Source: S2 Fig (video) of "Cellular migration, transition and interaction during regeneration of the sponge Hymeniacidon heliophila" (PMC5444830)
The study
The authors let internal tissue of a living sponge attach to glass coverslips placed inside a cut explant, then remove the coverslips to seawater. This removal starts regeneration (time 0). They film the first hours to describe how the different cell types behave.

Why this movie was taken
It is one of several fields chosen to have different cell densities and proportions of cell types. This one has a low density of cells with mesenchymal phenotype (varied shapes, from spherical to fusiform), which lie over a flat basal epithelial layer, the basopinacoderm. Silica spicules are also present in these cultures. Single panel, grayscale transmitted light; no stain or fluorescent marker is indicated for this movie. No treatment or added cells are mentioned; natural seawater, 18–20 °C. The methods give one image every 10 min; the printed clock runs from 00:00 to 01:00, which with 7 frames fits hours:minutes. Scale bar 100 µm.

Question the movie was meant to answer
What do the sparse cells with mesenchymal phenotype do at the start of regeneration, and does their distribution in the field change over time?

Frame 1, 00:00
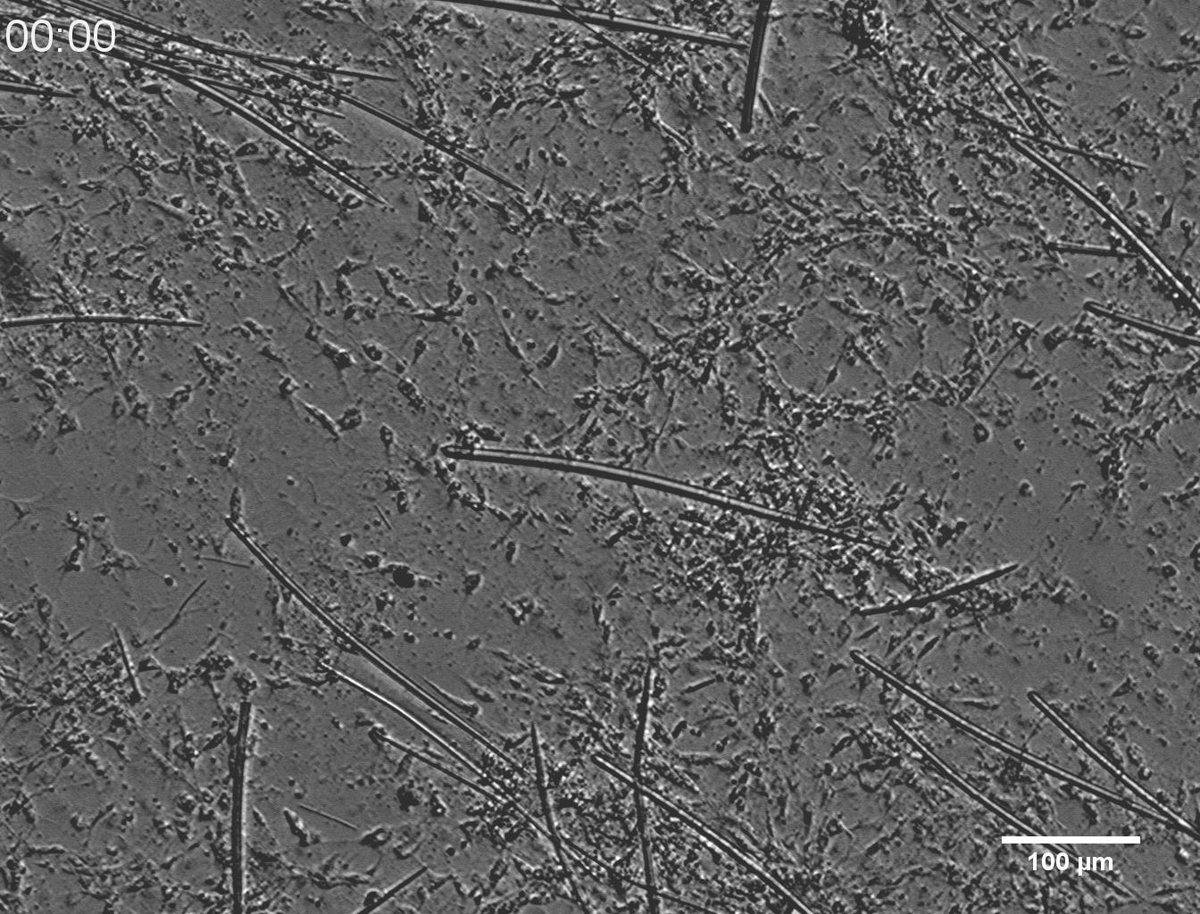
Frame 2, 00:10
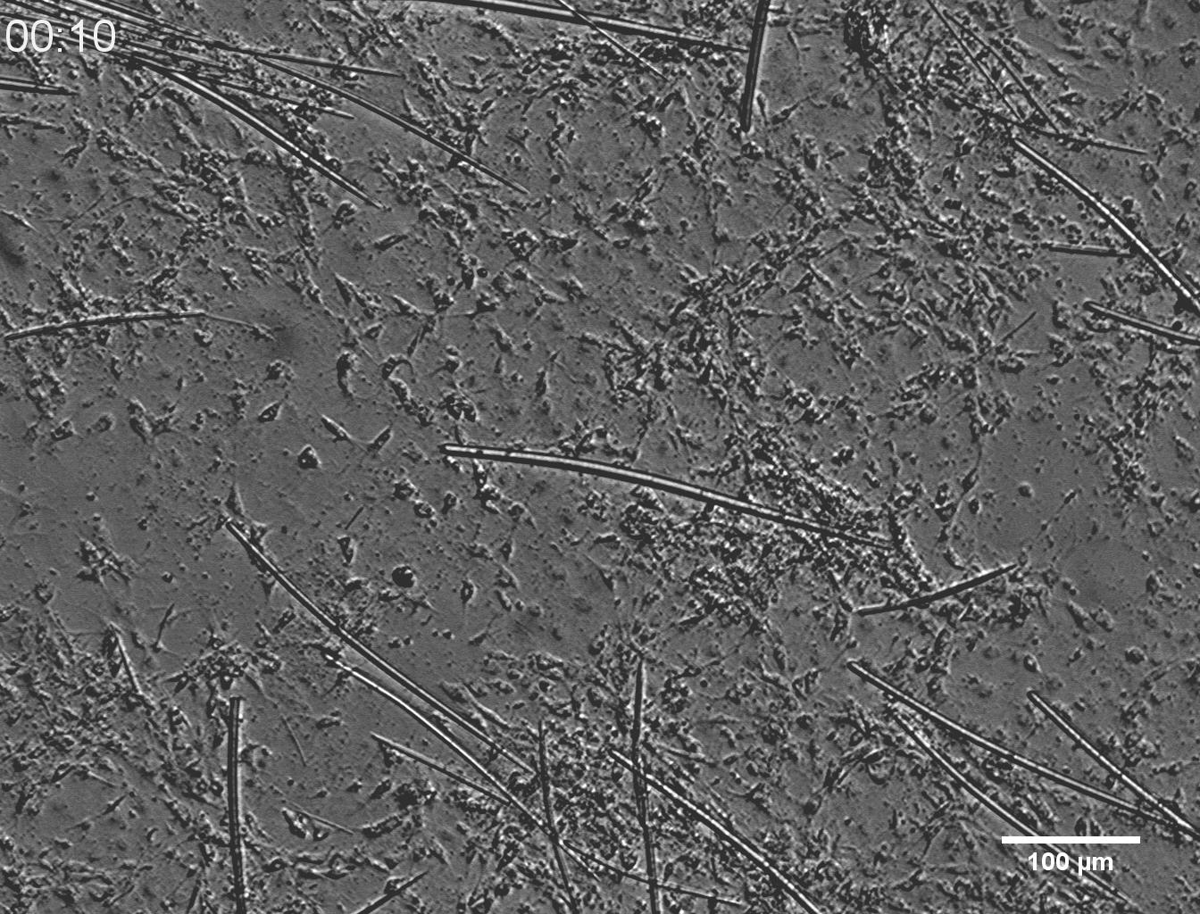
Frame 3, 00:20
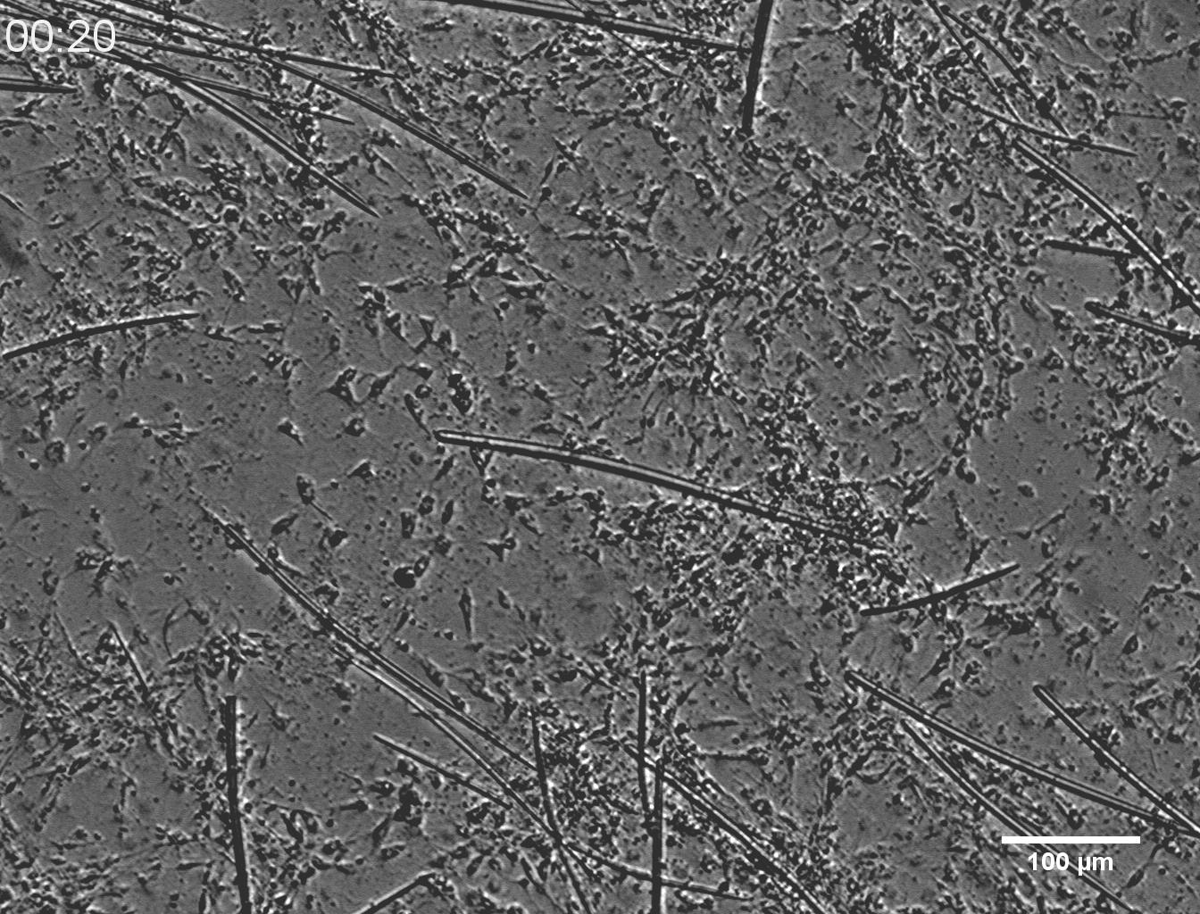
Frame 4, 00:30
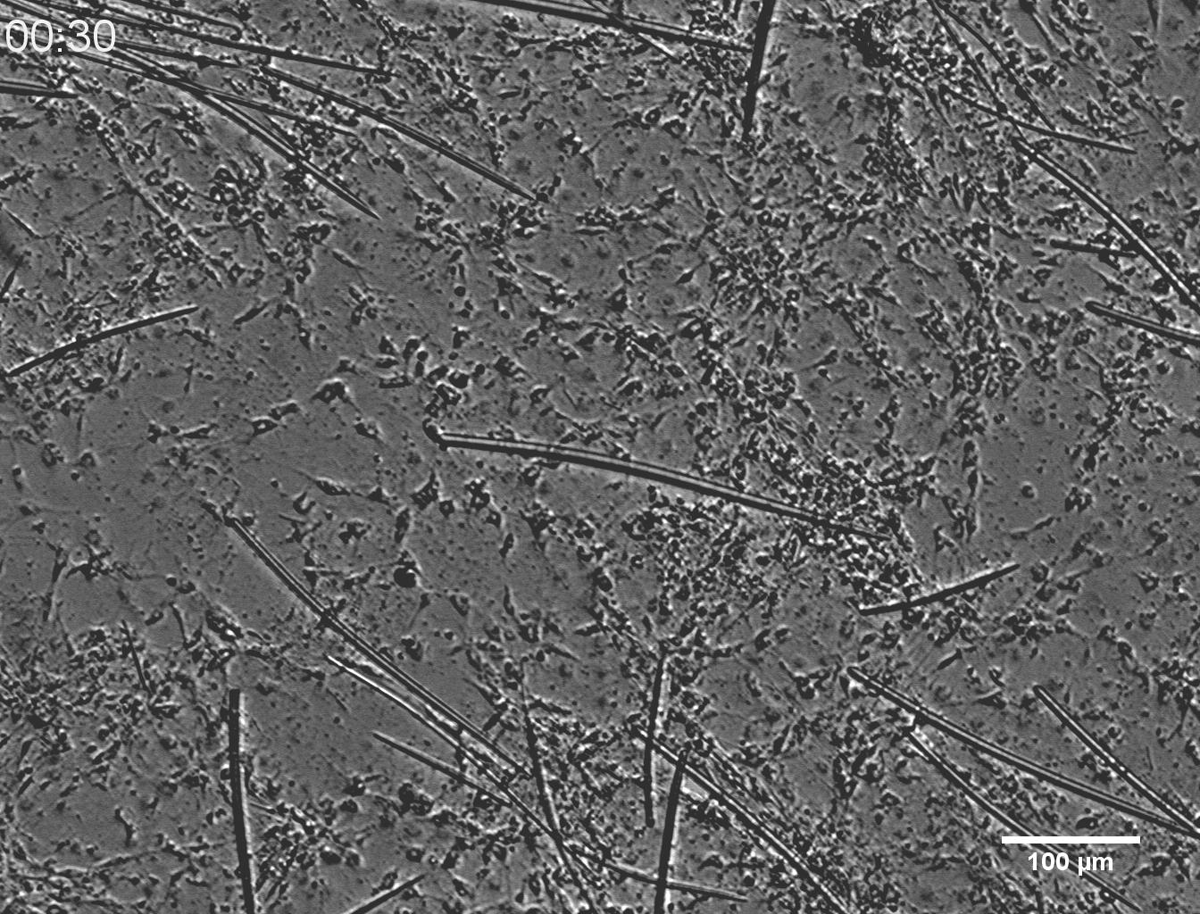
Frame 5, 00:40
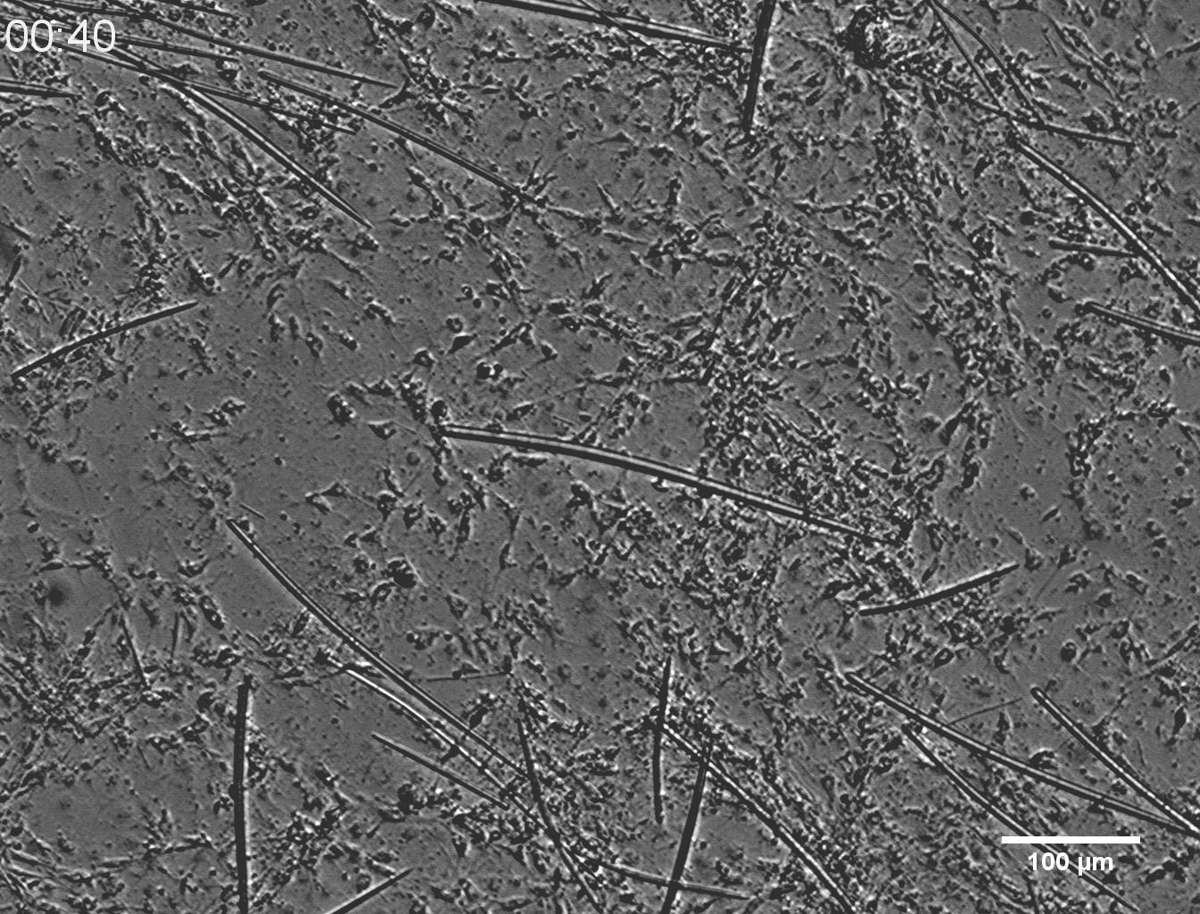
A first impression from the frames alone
Cells appear to haul one long spicule sideways over the floor, faster at its peak than single cells usually move. Seen: the upper end of this spicule travels about 80 µm in the hour, always in the same overall direction and mostly sideways to its own axis. Its largest steps are close to 20 µm per 10 min (00:30-00:50), slowing to about 10 µm in the last interval, while the short spicule nearby barely moves. Cells crowd around the leading end and floor is left open behind it. Known: in some sponges, specialised cells carry and erect spicules while building skeleton, but usually within organised tissue. Inference: cells sitting on a nearly bare basal layer may already exert coordinated traction on skeleton within the first hour of regeneration. The peak step is about twice the roughly 10 µm per 10 min reported for tracked cells in another field, which points to collective pulling, a contracting floor or a mechanical slip rather than one cell towing at its usual speed.

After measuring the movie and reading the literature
Sponge spicule travels with a moving cell band
In the first filmed hour of sponge regeneration, one long glass spicule slid and turned mostly sideways by about 80 µm, in step with a moving band of cells, which is most simply read as skeleton carried along as cells gather, although the pull itself was not tested.

What is not tested comes first: no inhibitor, fixed culture, label or fast imaging is available, so the cause of the movement is inferred, from one spicule in one movie.

The movie shows sparse sponge cells over a flat basal layer just after the coverslip is freed. A long oblique spicule near the lower edge moves. I confirm this. Its upper tip travels about 83 µm in the hour, in steps of roughly 15, 11, 13, 20, 20 and 10 µm. The fitted shaft moves about 60 µm across its own axis and turns 12 degrees. Its lower end is outside the field. Stage drift is excluded: whole-frame shifts are at most 3 px per step, and a nearby short spicule stays in place. Scale is uncertain by about 15%, because Fig 6 and the movie bars do not quite agree.

Cells lie on both sides at first. The cell-rich band then shifts by about 60 µm in step with the shaft, floor clears behind, and cells are dense just ahead. This holds whether or not the spicule's halo is masked. It is not unique: 3 of 134 control windows show an equal shift in that direction, and 14 of 134 one as large either way, so bands condense elsewhere too. A touching upright spicule swings along; of seven spicules read by eye, four moved, in different directions, and three did not. This fits a spicule carried in a condensing cell band, but shows co-movement, not pull.

The speed argument fails. An authors' track in S3 includes a step of about 16 µm in 10 min, and a spicule in the dense S4 stream steps up to about 23 µm. Speed also does not prove cell force: in S1 a loose spicule on floor free of mesenchymal cells jumps over 100 µm in one interval, then comes to rest. That motion reverses and runs largely lengthwise, unlike the steady sideways travel here, so I favour carriage by cells (about 0.65), with passive movement the main rival (0.22).

The source paper already reports the general process: contraction, clustering and, in dense tissue, mass displacement carrying spicules, coloured in Fig 8. Fig 6 contains this spicule's movement without comment. Freshwater sponges have specialised transport cells (PMC6322483); nothing here shows that organised process. What is left is one example in a sparse field, in the first hour. Faster imaging with labelled cells, both spicule ends in view, and fixed or actomyosin-inhibited cultures would decide it.

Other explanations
1. Passive movement (water disturbance, settling, or elastic release of a spicule held off-frame), cells following or swept: about 0.22. For: in S1 a loose spicule on floor without mesenchymal cells jumps more than 100 µm between frames 4 and 5 (by the printed bar) and later settles; cause and effect cannot be ordered at 10-min intervals. Against: that motion reverses and runs largely along the axis; the present one is one-directional for 6 of 6 intervals, sideways, and matched by the texture band.
2. Directed transport by specialised cells, as in freshwater sponges: about 0.05. For: cells touch the shaft. Against: no erection or fixed destination is seen; several spicules shift with cell masses; cell identity unknown.
3. Contraction of the basal layer dragging the spicule: about 0.06. For: basal cells can stream with the tissue in this paper. Against: the best correlated bare-floor patch moves only 0-4 px in the first five steps (right patch); its last step (9,7 px) is poorly correlated, and the floor under the spicule was not measurable.
4. Drift, refocus or wrong identity: about 0.02.

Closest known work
PMC5444830 (opened), nearest: same sponge and preparation; spicules displaced and aligned inside a dense stream, Fig 8/S4. Same: spicule moves with cells, at similar speed by my measurement. What is left as new: one example in a sparse field in the first hour rather than dense tissue at 9-15 h.
PMC6322483 (opened passages): summarises Nakayama et al. 2015 in Ephydatia, where transport cells carry spicules that are then erected and cemented. Same: cells move spicules. Differs: organised skeleton building by identified cells. Nakayama 2015 did not come up in my searches and was not opened.
PMC8066720 (opened passages): review of sponge whole-body regeneration; says aggregates can include spicules, nothing on spicule traction in those passages.

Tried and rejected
Block cross-correlation of cell patches: low scores and scattered vectors although planted shifts were recovered, so no cell-flow speed is claimed. Shaft halo as the cause of the co-moving band: rejected, masks of 0 to ±30 px agree; placing only a moving mask in 4 other windows gave no such rise. Uniqueness of the band shift: not upheld, 3 of 134 control windows equal it. Stage drift: rejected. Exceptional speed: rejected. Cells only at the leading side from the start: rejected. Searches for a closer report of spicule dragging in marine regeneration gave none.

